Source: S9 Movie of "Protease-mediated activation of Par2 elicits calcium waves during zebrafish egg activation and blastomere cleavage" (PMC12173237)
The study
The authors ask whether serine proteases and the protease-activated receptor Par2a, a cell-surface G protein-coupled receptor, have a role in calcium signalling during zebrafish egg activation and the first cell divisions. They use inhibitors, mutants and live imaging.

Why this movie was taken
To look at where the receptor is in early embryos. The embryo comes from a Tg(zp3:par2a-egfp)lkc8 transgenic female crossed to wild-type males (natural fertilization). The zp3 promoter is active in the oocyte, so the Par2a-eGFP fusion protein is supplied by the mother. Single panel: a dechorionated embryo mounted in agarose and filmed from the animal pole by light-sheet microscopy during blastomere cleavage. The only signal is Par2a-eGFP fluorescence, shown in false colour; the intensity bar runs from 267 (black/dark blue, low) to 1184 (white, high). The printed clock runs from 0 to 119 min over 120 frames, so about 1 min per frame; 0 min is not stated as time of fertilization. Scale bar 100 µm.

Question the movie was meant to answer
Where is Par2a-eGFP found in the early embryo, and does its distribution change over time?

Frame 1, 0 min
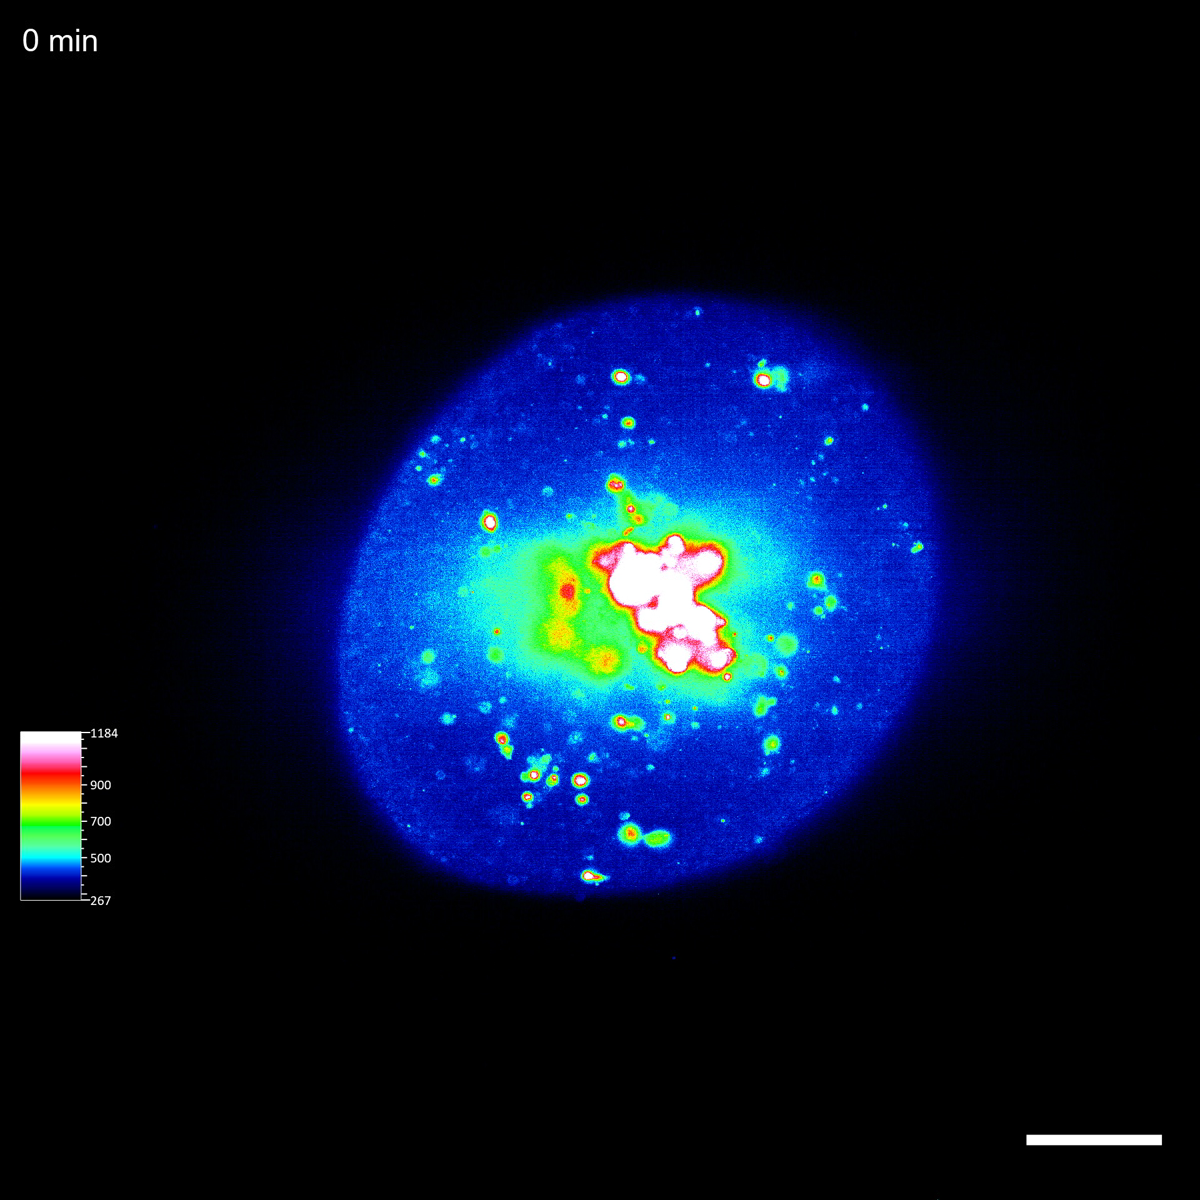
The system is a cleaving zebrafish embryo: a cap of cytoplasm, the blastodisc, sits on a large yolk cell and is seen here from the animal pole. It relies on proteins and RNAs loaded by the mother, divides without growing, and in zebrafish completes early divisions roughly every 15 min. Calcium rises at egg activation and again around cleavage furrows. Par2a could feed into such signals: serine proteases cut PAR2-type receptors, exposing a tethered ligand that, in other cells, can activate Gq, phospholipase C and IP3-driven calcium release, after which the receptor is usually internalized. The movie asks whether maternal Par2a-eGFP lies at membranes, furrows or internal compartments, and whether it relocates.

At this moment the blastodisc, about 440 µm across, has a smooth outline and no resolved furrow, suggesting a one-cell embryo or one between visible cleavages. Par2a-eGFP is unevenly stored: a lobed, saturated mass about 100 µm long lies centrally within a diffuse halo, and scattered round bodies several micrometres wide dot the dim cytoplasm. The surface shows no strong rim of receptor. The bodies are probably vesicles or endosome-like stores, though fusion-protein aggregates or yolk autofluorescence could contribute; without a membrane or organelle marker, their identity and depth remain open.

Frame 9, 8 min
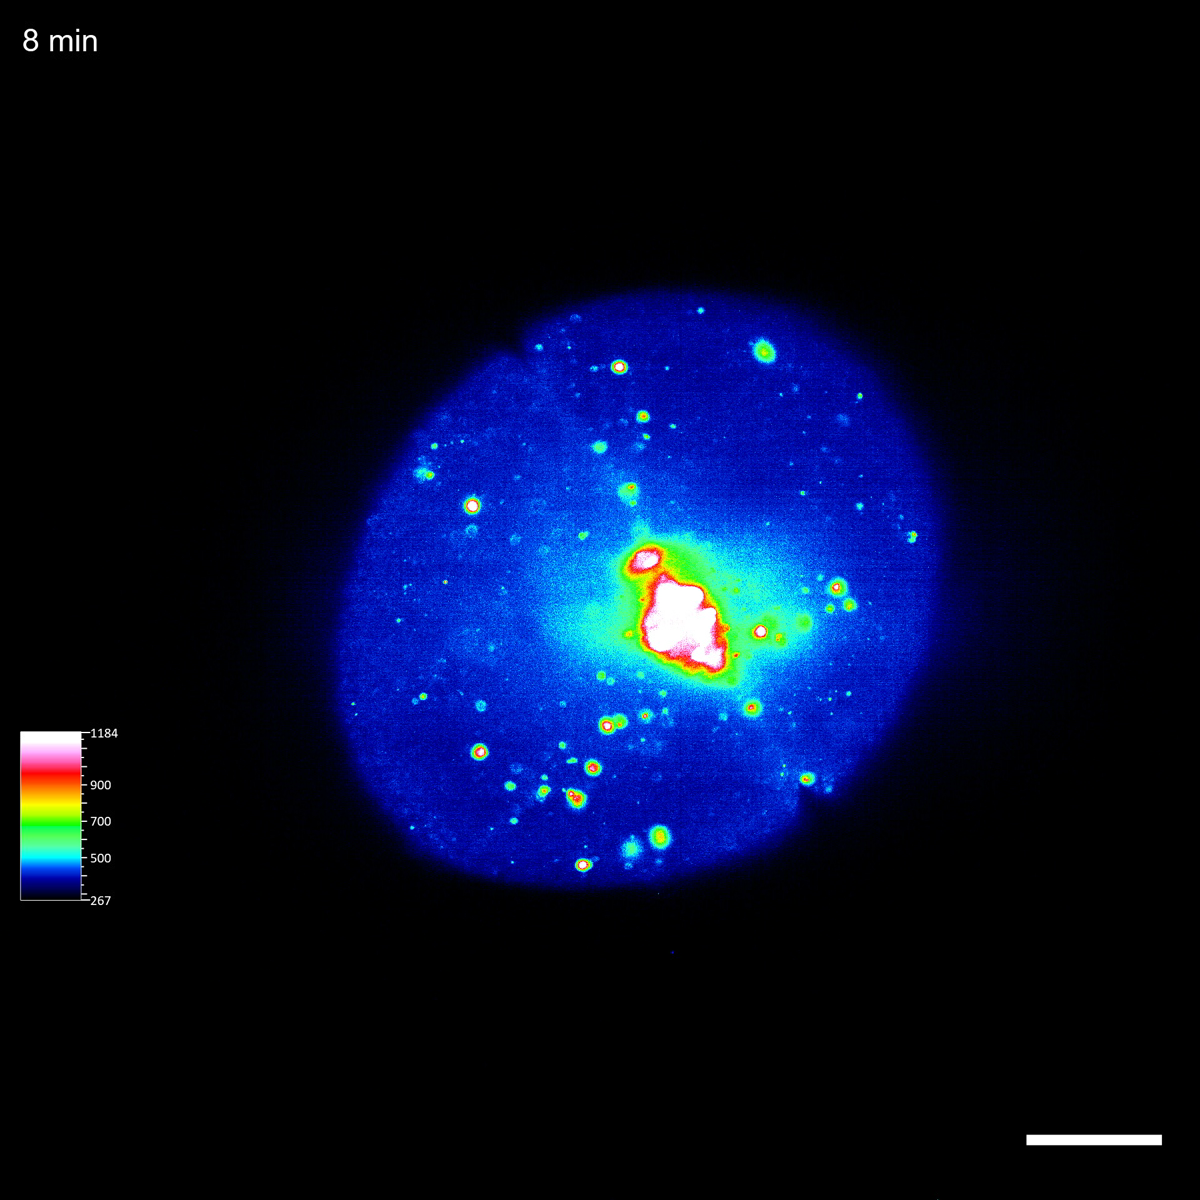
The embryo is now in cytokinesis. At 4 min two indentations open on opposite sides of the blastodisc; they reach roughly 10–15 µm by 5 min and hold to 8 min, marking one cleavage plane that splits it into two blastomeres, probably the first division. A contracting actomyosin furrow would account for this, with calcium waves known to accompany it in zebrafish. Only a faint, diffuse Par2a-eGFP haze follows part of this plane inward from the notches; neither furrow nor outer surface shows a strong receptor rim, so furrow recruitment is not established.

The central mass about doubles in area by 2 min, declines slowly to 6 min, then collapses by 8 min and ends elongated along the division plane. This reversal is fast for synthesis and breakdown of receptor. More likely the yolk and deep cytoplasm rise into and sink out of the optical section as the blastodisc reshapes, so my earlier description of the mass as stored Par2a was too firm, since yolk autofluorescence may dominate it. The scattered bodies persist with small displacements, consistent with cytoplasmic flow.

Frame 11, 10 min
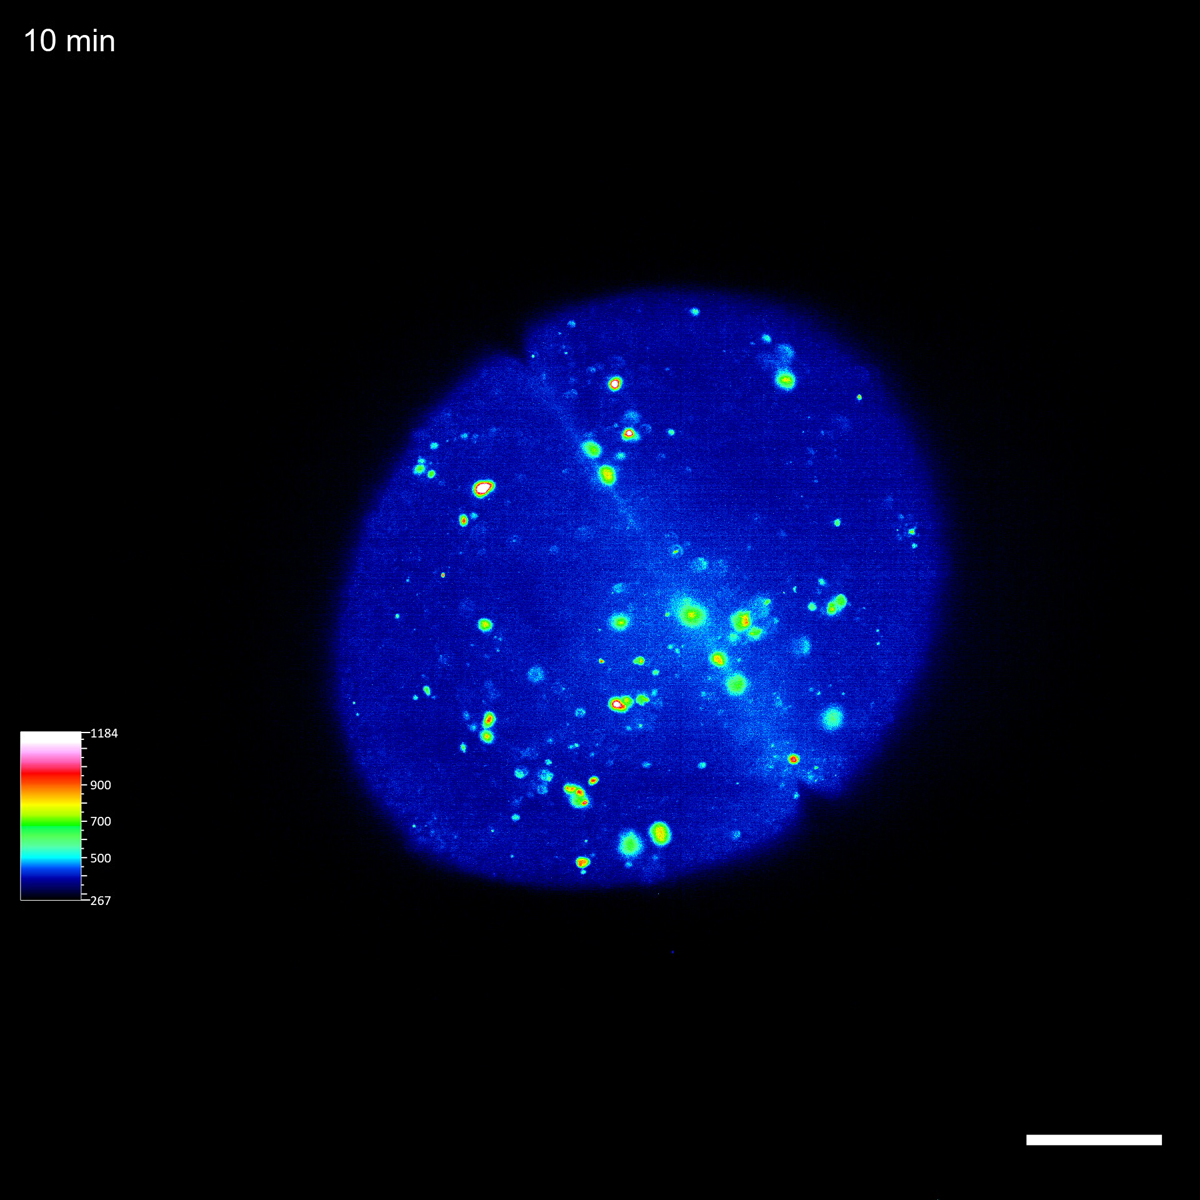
The two blastomeres are now being partitioned along the plane marked by the notches. A thin, straight Par2a-eGFP line, barely brighter than the cytoplasm, runs inward from one notch toward the centre, while only a broader haze marks the opposite side. The diffuse haze seen at 8 min has sharpened into this line, as expected if some receptor sits in the new, closely apposed furrow membranes. Two facing membranes could produce the signal without special recruitment, and the outer surface still has no clear rim.

The central mass shrinks to one saturated body by 9 min and is gone by 10 min, leaving separate bodies and a weak haze. Its surrounding halo fades with it, so much of that halo was probably scattered light rather than a receptor pool. This strengthens the view that yolk or deep cytoplasm left the section as the embryo reshaped. Several bodies lie along the division plane, but their modest shifts do not show directed delivery to the furrow.

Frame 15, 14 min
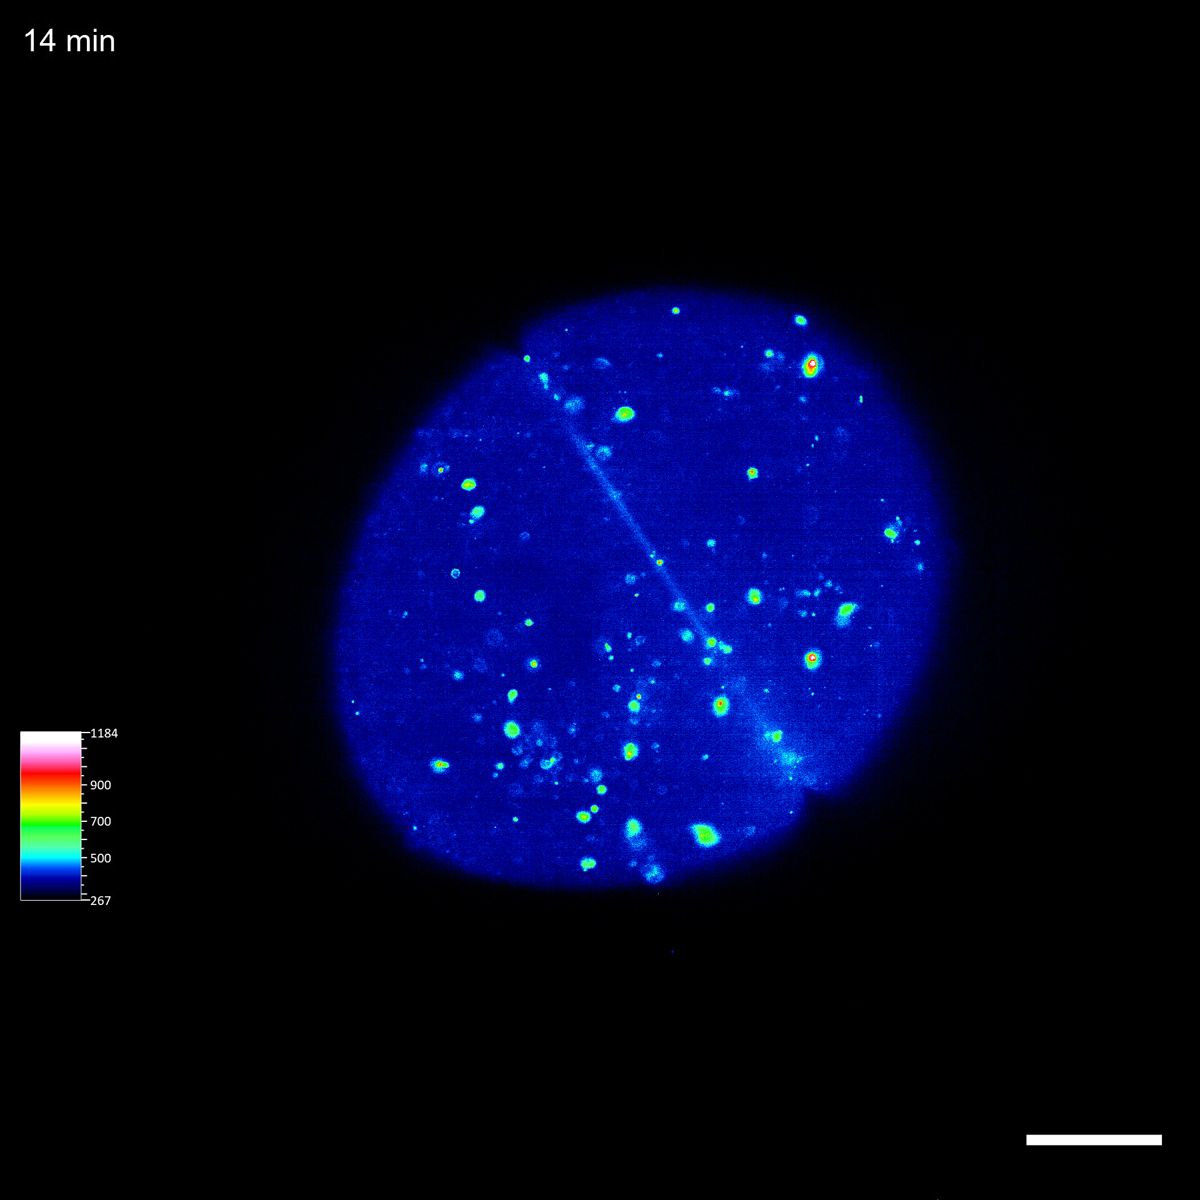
The two blastomeres are now separated along most of the plane in this section. By 11 min the Par2a-eGFP line has spread from one notch through the centre; it then narrows slightly and persists to 14 min, while the notch at that end becomes shallower by about a third and the outer outline barely moves. This fits the end of ingression, when the daughter membranes meet and lie against each other. In zebrafish, vesicle exocytosis has been proposed to add membrane to the maturing furrow and could deliver receptor, but the line is brightest at 11–12 min and weaker by 14 min, so doubled membrane still explains it. Near the opposite notch the signal remains a haze, probably because the septum is tilted or less mature there.

The central haze has mostly cleared. Some bodies now show a bright rim around a dim interior, which favours membrane-bound vesicles over solid aggregates, although yolk granules could look similar. Small bodies touch the line, but they shift between minutes without visibly merging into it. Receptor delivery or internalization therefore remains unproven.

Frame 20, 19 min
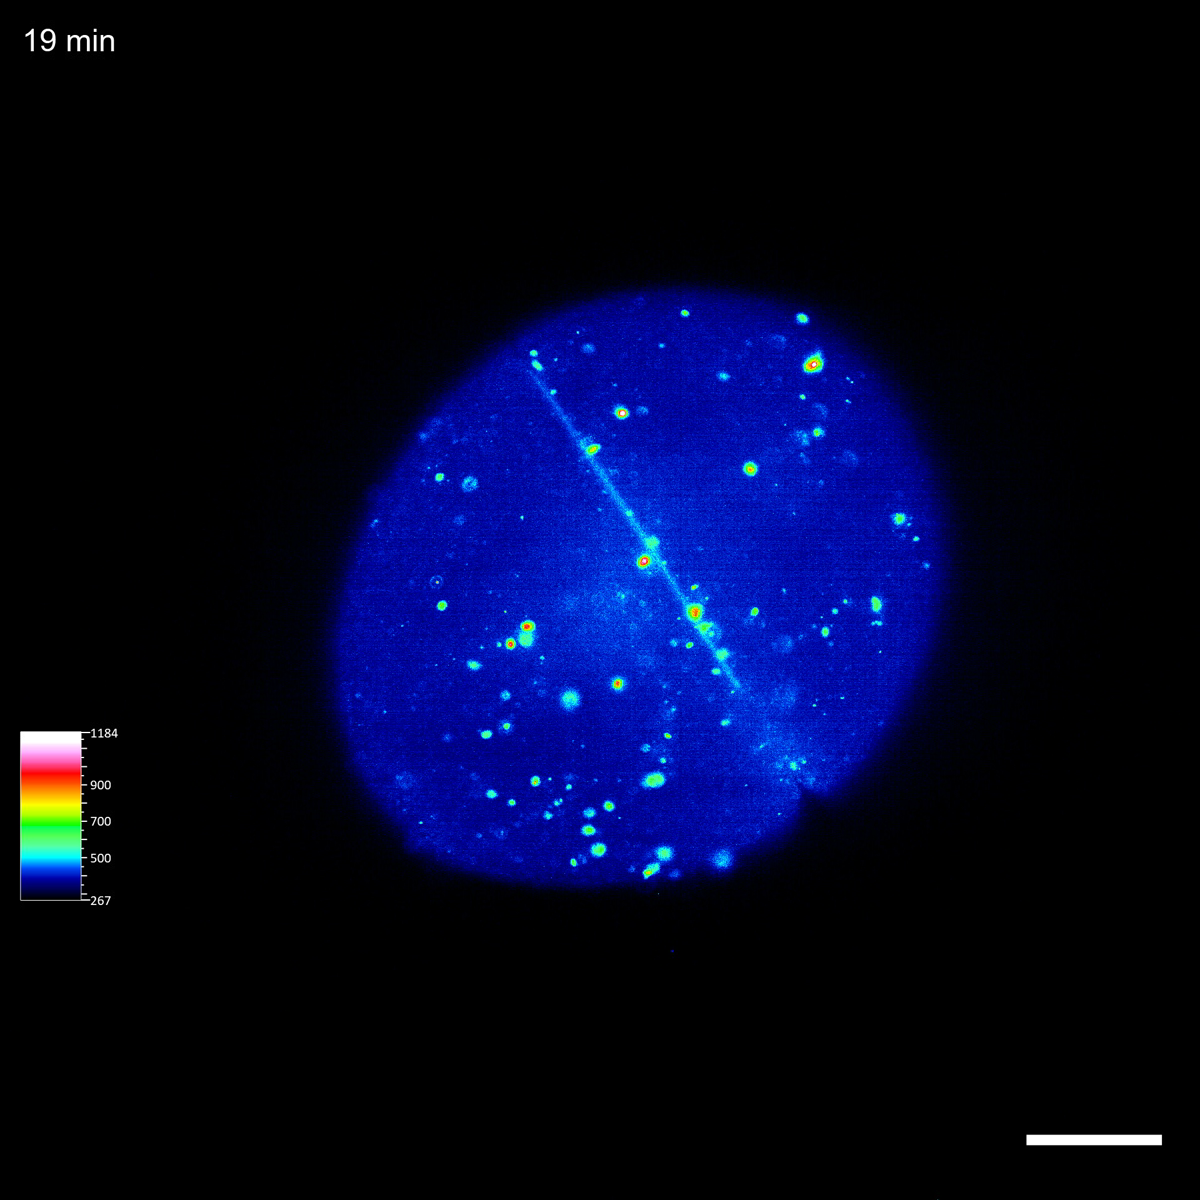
The two blastomeres are consolidating their shared boundary. Par2a-eGFP now forms a sharper, more continuous line that changes little until 16 min, brightens through 19 min and extends a little further toward the remaining notch. This gain weakens my earlier point that the line was not brightening steadily. It fits receptor accumulating in the maturing septum, though tighter or more vertical apposition of the two membranes would look similar. The other notch persists to 18 min and is smoothed out by 19 min, probably as the cells adhere and furrow tension relaxes.

From about 17 min a diffuse haze returns around the centre, most strongly in one blastomere, and larger bodies appear beside the line at 18–19 min. Deep cytoplasm or yolk is probably rising toward the section again, as it did before the first furrow, perhaps as the next cycle begins. The bodies may have arrived with it, so their contact with the line does not show fusion. No second furrow is visible yet.

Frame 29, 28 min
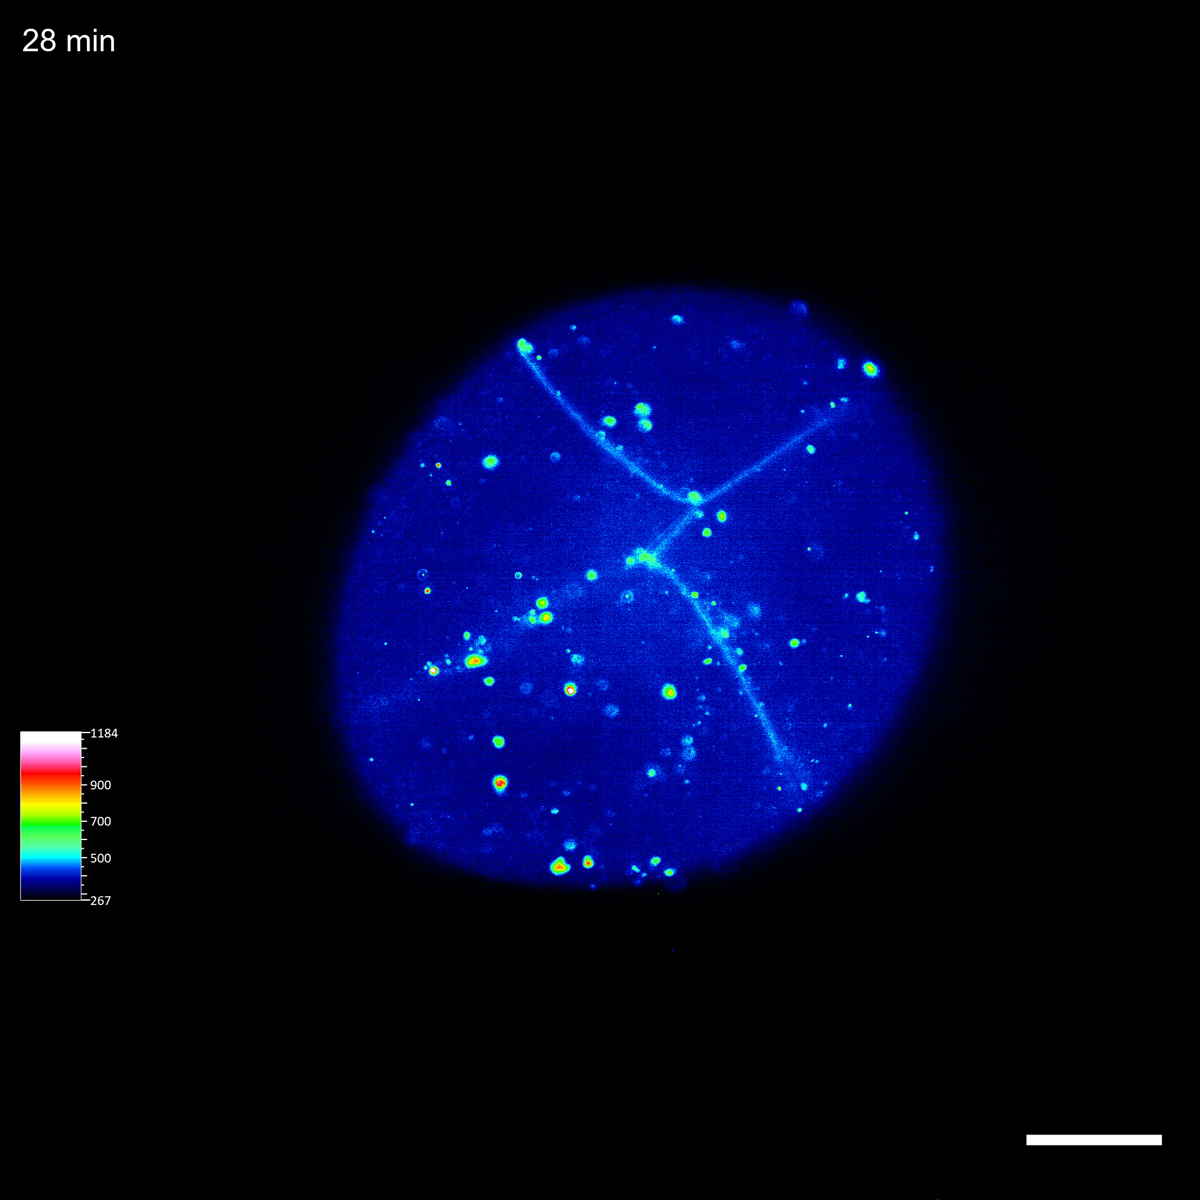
The two blastomeres have divided again, giving four cells, with second cleavage planes roughly perpendicular to the first. A faint Par2a-eGFP band marks the new plane in one blastomere by 24 min and sharpens into a line by 28 min; its sister's remains hazy and dotted with bodies. The receptor signal thus reappears at each new boundary, while the outer surface still lacks a rim. The newer lines are dimmer than the first septum, consistent with gradual maturation.

The first septum bends from about 24 min and forms a zigzag by 28 min. Its short middle segment now links two three-cell junctions, so one diagonal pair of cells touches and the other is separated. Unequal cortical tension from offset new furrows probably pulled it.

The granular haze peaks in one blastomere at 24–25 min, then vanishes by 28 min, as around the first cleavage. This favours cyclic yolk or deep-cytoplasm movement, with embryo tilt possibly explaining the asymmetry. Bodies along the new planes could be carried by these flows; fusion remains unseen.

